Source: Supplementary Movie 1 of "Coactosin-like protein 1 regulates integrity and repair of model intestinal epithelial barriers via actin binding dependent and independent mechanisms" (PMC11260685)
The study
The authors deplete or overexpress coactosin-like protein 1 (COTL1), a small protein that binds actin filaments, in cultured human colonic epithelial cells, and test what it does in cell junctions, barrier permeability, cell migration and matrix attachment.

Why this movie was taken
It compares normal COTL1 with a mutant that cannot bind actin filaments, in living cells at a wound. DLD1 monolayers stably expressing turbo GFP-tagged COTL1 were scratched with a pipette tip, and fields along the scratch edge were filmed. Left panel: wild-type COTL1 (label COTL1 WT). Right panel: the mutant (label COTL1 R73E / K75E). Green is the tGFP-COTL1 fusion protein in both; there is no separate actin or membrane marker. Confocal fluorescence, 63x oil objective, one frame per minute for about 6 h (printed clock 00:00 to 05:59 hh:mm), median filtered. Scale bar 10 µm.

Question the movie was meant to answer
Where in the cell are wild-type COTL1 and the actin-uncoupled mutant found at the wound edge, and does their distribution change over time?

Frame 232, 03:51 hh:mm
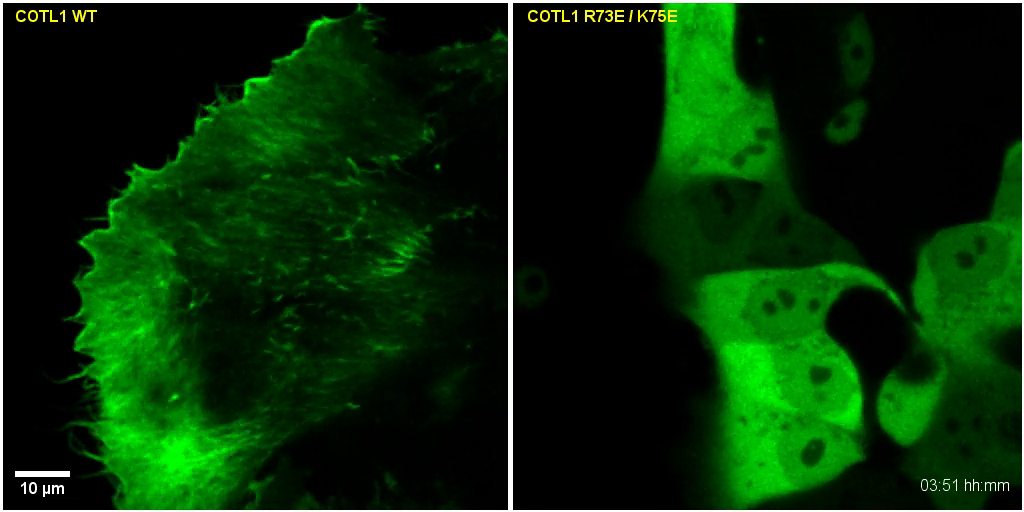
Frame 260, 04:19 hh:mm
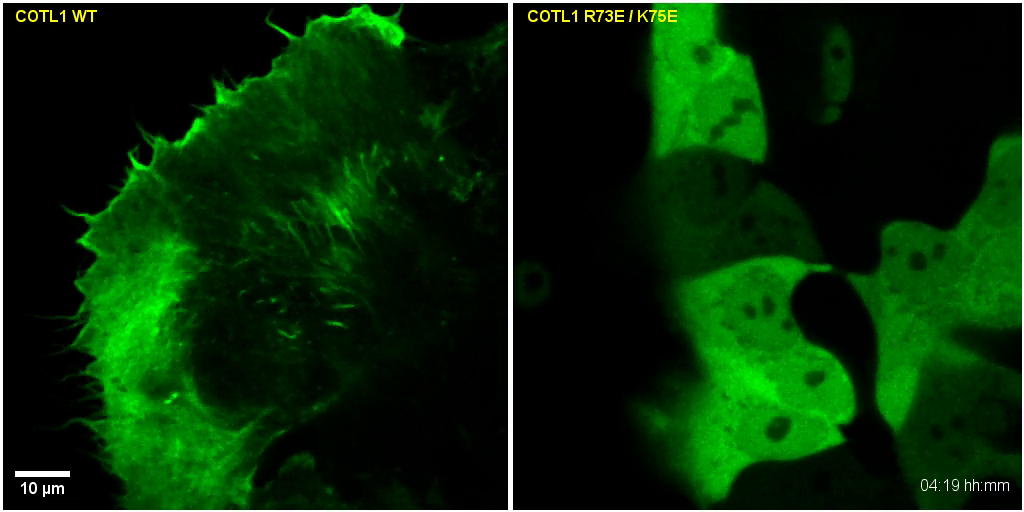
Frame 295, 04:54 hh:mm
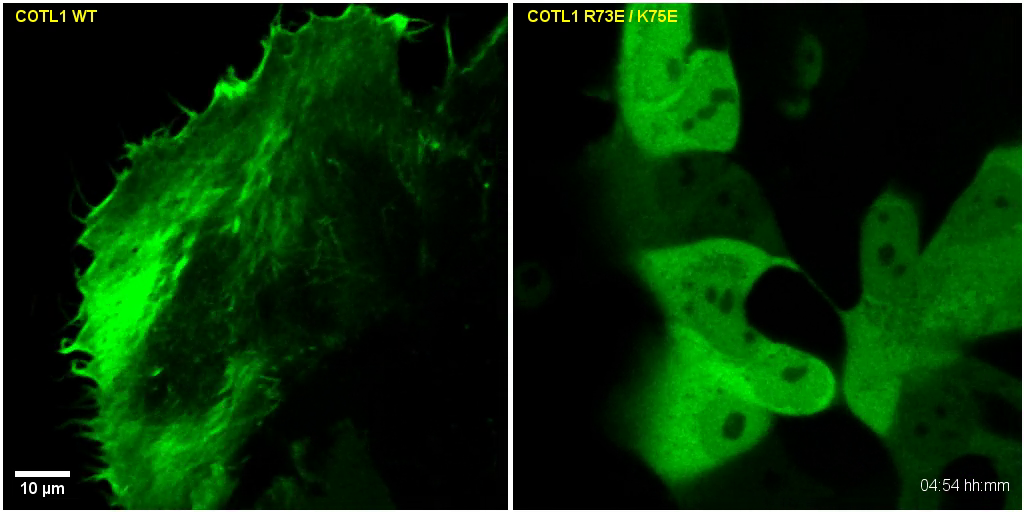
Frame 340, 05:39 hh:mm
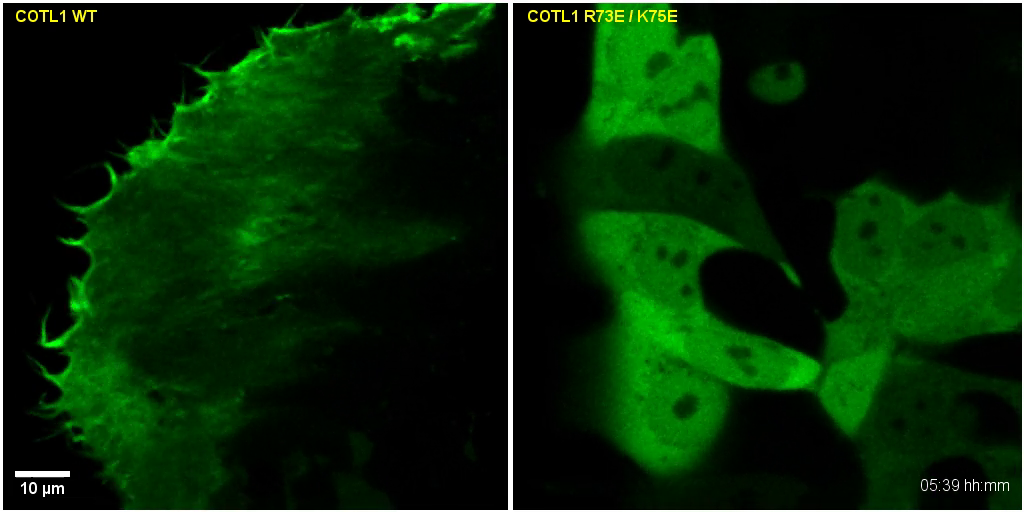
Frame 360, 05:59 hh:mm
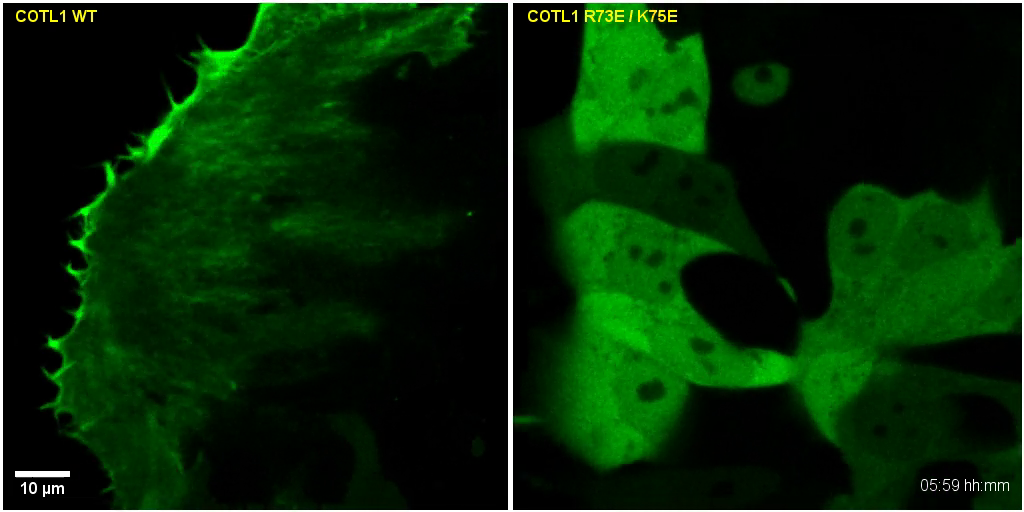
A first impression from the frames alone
The main COTL1 assembly leaves the front within minutes while distant assemblies light up. At 04:54 most bright COTL1 is in an oblique band behind the wound margin. By 04:57 that band is largely gone, and two far-apart sites are bright instead: a patch near the lower tip and a cable along the upper rear gap. By 05:07 the signal is mostly in an upper rear node. The sites are tens of micrometres apart, too far for a bundle to travel intact in about 3 min. This suggests filaments coming apart in one place while freed COTL1 binds new or newly tensed filaments elsewhere, possibly from a limited shared pool, or a cell-wide contractile pulse. The notes describe each assembly but not their possible trade-off. Focus tilt could mimic an exchange.

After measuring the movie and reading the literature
Actin-binder band sweeps rearward from wound edge
In one gut-lining cell beside a wound, a bright zone of the actin-binding protein COTL1 that seemed to vanish and reappear far away is seen, minute by minute, to sweep across the upper part of the cell to its far edge, where a gap had just opened; whether the gap has anything to do with it is untested.

What is not shown comes first: there is one cell, one plane, no actin or myosin marker, and no second movie. Cause and mechanism are untested.

The cell is a wild-type DLD1 cell at a wound, with COTL1, an actin-filament-binding protein, gathered in a band behind the margin. The first reader compared three frames and saw the band go while a lower patch, a rear cable and then a rear node lit up. Those intensity changes are real: the front region lost 35% in three minutes while the upper-rear regions rose, at the movie's maximum for three-minute redistribution.

The skipped frames change the meaning. Over frames 291-298 an oblique bright band crosses the upper lamella to the far edge. Its leading edge advances at 1.8-3.0 um/min in 5 of 6 rows over frames 291-295, then faster, 4-10 um/min in single steps. That last leg could include a hand-off between patches. Arrival is ordered in space only moderately (R2 0.43-0.57). The rear cable is therefore mostly where the zone reached the edge. The lower patch is separate and remains a distant, brief flare at a site bright minutes earlier.

Exchange from a limited pool is not supported. Gains and losses nearly balance, but they usually do in this cell, and front and upper-right signals are not opposed outside this event. Clipping in the front band forbids a true mass balance.

A missed detail gives context. A gap at the upper right flank began widening near frame 287-288, grew to about 110 um2 at frame 300 and was back to about 21 um2 by frame 305, with protrusions entering from both sides. This is 1 event. A second moving band (frames 319-324) ran to no gap and may itself include a hand-off; an earlier candidate (240-264) failed the motion test. So a gap-attracted band is a possibility, put at 12%.

Margin filopodia stay matched at r about 0.9, but a dim neighbour faded by a quarter over frames 294-304, so focus is not fully excluded. Texture barely moved while the second band did, at low match quality, hinting at sequential assembly rather than flow.

The paper reports only dynamic recruitment to protrusions and stress fibres, with fixed or unwounded images. The nearest opened paper describes ventral F-actin waves at 1.6 um/min. What is left as new is a COTL1-marked instance in one wound-edge epithelial cell, worth repeating in two colours and z-stacks.

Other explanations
1. Shared-pool exchange between distant fixed sites (first reader). For: total fell only about 7% at frames 295-298; pixel gains 1.83, losses 2.09; the lower patch does light at a distance. Against: the moving band joins front and upper rear; near-balance (|net|/gross about 0.10-0.12) is the median state of this cell; no anticorrelation outside the event. Clipping and one plane prevent a mass balance. About 15%, and it may coexist with a travelling zone.
2. Contractile pulse or elastic recoil after the upper right flank let go. For: gap widening from frame 287-288 precedes front dimming; the speeding-up near frames 295-297 fits. Against: earlier arrival is ordered across minutes, not simultaneous. No myosin marker. About 30% as the driver; overlaps with the travelling zone.
3. Focus tilt or thickness change. For: single plane, dim neighbour fades about 25% over frames 294-304, focus dot untrackable at 285-297. Against: margin filopodia stable, fine detail visible throughout, edge shape truly changes. About 15%.
4. Illumination flicker. Strong in the first 2 h, mild here; cannot brighten one region while dimming another. Under 3%.

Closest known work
Nearest: PMC3206032 (passages opened). Ventral F-actin waves in U2OS move at 1.61 +/- 1.06 um/min. Same: a moving zone of comparable order of speed. Differs: actin and integrin markers, small waves away from the edge, no COTL1.
PMC4320108 (passages opened): in thrombin-treated endothelium, cortical fibre recoil opens a gap and lamellipodia then fill it; transverse arcs move inward. Same gap-then-fill order. Differs: cell type, no band sweeping to the gap in passages read.
PMC7380942 (passages opened): Rho/Rac waves from front to rear precede rear retraction. Differs: GTPase activity, not COTL1.
PMC5481797 (passages opened): actin fronts of dorsal ruffles meeting the cell boundary, mass-conserving model. Differs: dorsal rings.
PMC3890291 and PMC8256272 (passages opened): COTL1 in T-cell lamellipodia and on growth-cone actin bundles; no COTL1 wave in passages read.
Left as new: only that COTL1 marks such a moving zone in one wound-edge gut epithelial cell.

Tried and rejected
Fixed-site trade-off: not supported outside the event. Third sweep at frames 240-264: failed the arrival test, so withdrawn as a repeat. Texture tracking to separate flow from sequential assembly: inconclusive. Steepest-edge tracking: noisy with jumps, e.g. x 242 -> 365 at frames 296-297 in row 90; replaced by level crossing, which has x 261 -> 315 -> 356 there. Enclosed-gap measure: failed. Static dot as focus control: failed before frame 298. Scale: a check misread the bar as 100 px; the true bar is 55 px. Lower-patch periodicity: autocorrelation peak only 0.33, not convincing.

